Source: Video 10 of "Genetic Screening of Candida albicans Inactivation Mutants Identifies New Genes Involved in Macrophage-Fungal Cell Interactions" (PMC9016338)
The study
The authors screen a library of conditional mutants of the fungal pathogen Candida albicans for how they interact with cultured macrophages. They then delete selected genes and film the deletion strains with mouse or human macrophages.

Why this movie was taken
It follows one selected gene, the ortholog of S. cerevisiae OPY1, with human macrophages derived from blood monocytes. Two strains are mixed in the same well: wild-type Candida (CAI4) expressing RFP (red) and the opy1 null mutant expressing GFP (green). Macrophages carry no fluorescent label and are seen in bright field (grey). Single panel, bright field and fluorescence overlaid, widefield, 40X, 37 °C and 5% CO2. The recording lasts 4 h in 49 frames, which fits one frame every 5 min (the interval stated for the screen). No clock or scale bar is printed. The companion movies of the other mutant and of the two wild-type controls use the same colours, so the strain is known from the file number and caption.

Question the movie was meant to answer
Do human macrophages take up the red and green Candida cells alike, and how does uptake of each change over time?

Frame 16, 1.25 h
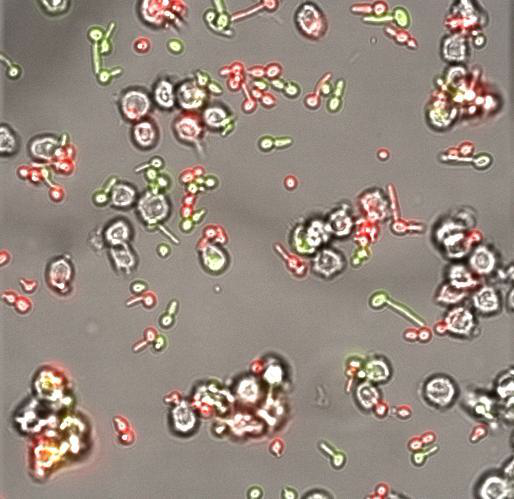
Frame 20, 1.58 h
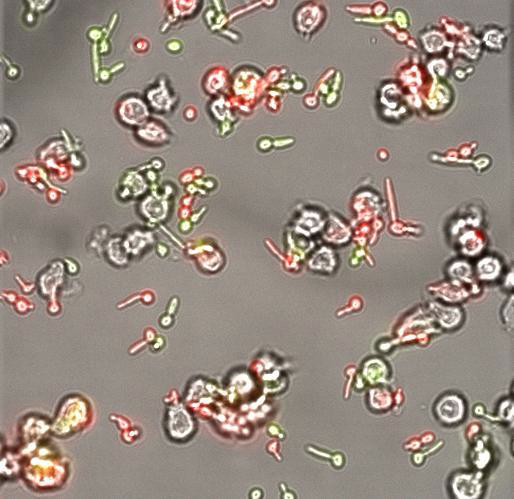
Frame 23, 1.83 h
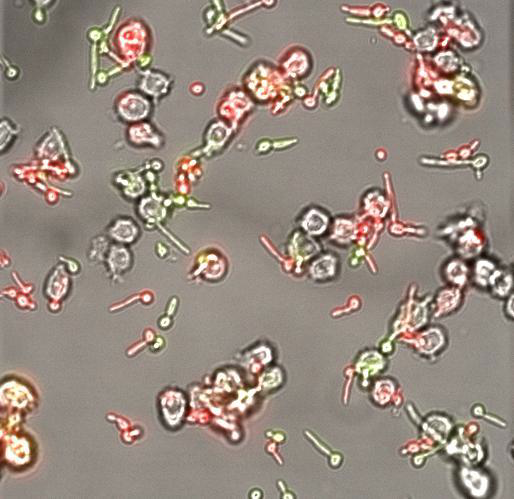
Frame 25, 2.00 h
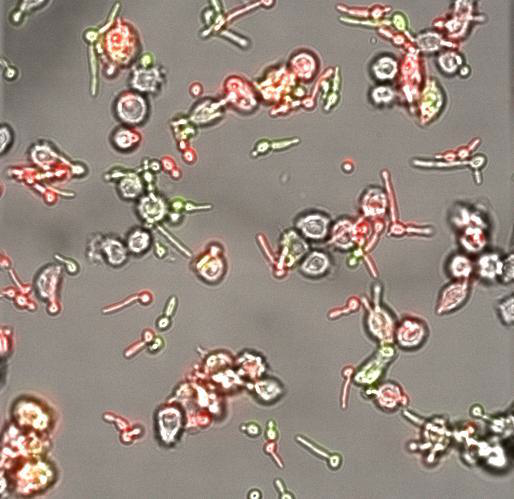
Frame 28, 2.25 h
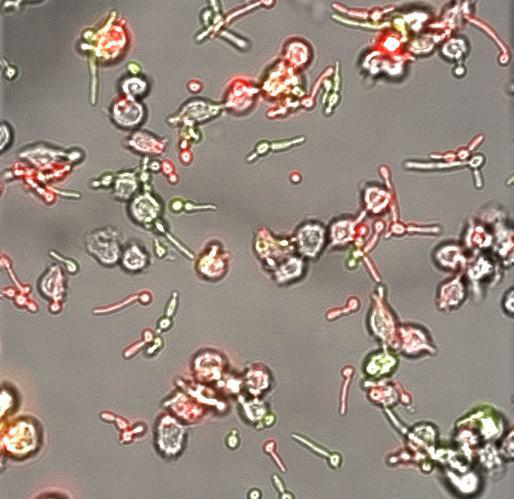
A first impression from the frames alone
A wild-type hyphal tip swells into a yeast-like body after a macrophage grips its shaft, while the sister filament stays thin. Seen: at 1.08-2.00 h the upright filament has a narrow tip, and a macrophage lies against it from about 1.25 h. From 2.17 h the tip widens into an ellipsoid that enlarges through 3.25 h. By 3.50-4.00 h it has a terminal knob and a bright RFP bead at its base. The other filament of the same mother cell lengthens as a thin tube until it reaches macrophages at about 2.5 h. Established: hyphal width depends on tightly focused tip secretion, and macrophage contact can damage or slow hyphae. Inference: local contact may disturb polarity or trigger yeast-like budding in one arm only. The sister arm is a partial internal control for genotype, reporter and medium.

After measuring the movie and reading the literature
Candida tip swelling happens without macrophage contact too
A Candida filament held by a macrophage really did stop lengthening, swell at its tip and bud again, but an unheld cell in the same field did nearly the same, so this one case does not show that the grip was the cause.

What is untested comes first: one gripped filament was followed, no rate of swelling with and without contact was obtained, and there is no polarity marker. Cause and mechanism therefore remain open.

The event itself is real. One wild-type cell carries two filaments at a right angle. The upright one lengthens from 31 to 59 px by frame 24, slows, and stops near 69 px by frame 33. Meanwhile its tip widens from a core of 3.0 px to 7.4 px, then grows a terminal knob and a bead at the bulb's base. The bulb swells smoothly from the tip, so a second yeast or a focus shift is unlikely. A macrophage touches the shaft from frames 15-16 and cups it from about frame 26.

The causal reading meets evidence of the kind its author said would refute it, though not the rate that was asked for. Of five selected red filaments with free, ungripped tips, four widen 1.8 to 2.4-fold, and the one that keeps extending does not. One of the four, cell I, makes a bulb almost as large, then a terminal knob and a bud from the mother near frame 42. In Video 12 an untouched wild-type cell widens more modestly, 4.0 to 5.5 px, and then buds at both ends at frames 31-33, with a macrophage arriving only at frame 49. One filament emerging from a macrophage stays parallel-sided.

Some facts favour the grip. Cell I entered the field at frame 18 with an unknown past. The clearest bulbs without grip are on short first segments, whereas the gripped arm was long, and no ungripped long filament swelled as sharply. The slowdown also coincides with cupping. I leave about 18% for the grip.

The sister filament is a poor control: it was stalled until frame 21 and sped up just before its partner stopped.

The simplest account (inference) is a pseudohypha-like pattern: a slowed segment widens and new narrow growth starts from it. The authors call the normal end form without macrophages 'pseudo-hyphae/filamentous' and saw no effect of murine phagocytes; the event is not described. The nearest paper, PMC11482207, reports stop-and-swell inside macrophages and never outside. External swelling is what remains, in a different strain and medium. PMC8053999 reports folding that slows hyphae.

File note: the deposited Video 11 (kre1) is pixel-identical to this Video 10 (opy1), although Figure 6C shows another field. The red wild-type identity is the same in both captions.

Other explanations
1. Shaft grip disturbs or slows the tip (first reader): about 18%. For: U slows as the macrophage cups it; folding is published to slow hyphae; U is the sharpest bulb among long filaments. Against: n=1; about 8 frames of growth after first touch; swelling in 4 of 5 selected ungripped tips; one contacted filament stays parallel. Not excluded. 2. The two arms compete for growth supply: about 8%. For: S restarts at frames 21-24, just before U stops. Against: one cell; I and M widen with no growing sister arm at that time. 3. Focus, projection or stuck yeast: about 4%. Against: smooth growth of core and rim over more than 10 frames. 4. Phagosomal swelling as in PMC11482207: does not fit, because the bulb lies outside the visible macrophage outline (no z-stack or membrane dye to prove it).

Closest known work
PMC11482207 (opened in passages), nearest: many C. albicans apices inside macrophages stop elongating, swell, and then resemble pseudohyphae. Same: stop, swell, continue as constricted ellipsoids. Different: internalized filaments, with the statement that swelling was never observed in filaments external to macrophages. What is left: swelling of external tips, gripped (1) and ungripped, in another strain, medium and macrophage type; its threshold (maximum/septal diameter at least 2.0) was not measured here, so it is no formal contradiction. PMC8053999 (opened in passages): macrophages fold hyphae and slow their growth; no tip bulb in the passages read. Abstracts only: PMC3873432 (pseudohyphae ellipsoidal with constrictions, often wider than hyphae), PMC5897098 (actin cuff on partly engulfed hyphae), PMC4371639 (tip contact skews polarity machinery).

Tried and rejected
Video 11 as a replicate: rejected, duplicate. Sister arm as a clean control: rejected, stalled to frame 21 and later covered. Stuck yeast or focus change: rejected on smooth growth of core and rim. Rim width alone was noisy near the macrophage, so core width was added. A full-field rate by contact was not attempted: annotated sheets were made, but clusters hide most gripped tips; picks are by hand and filaments selected.

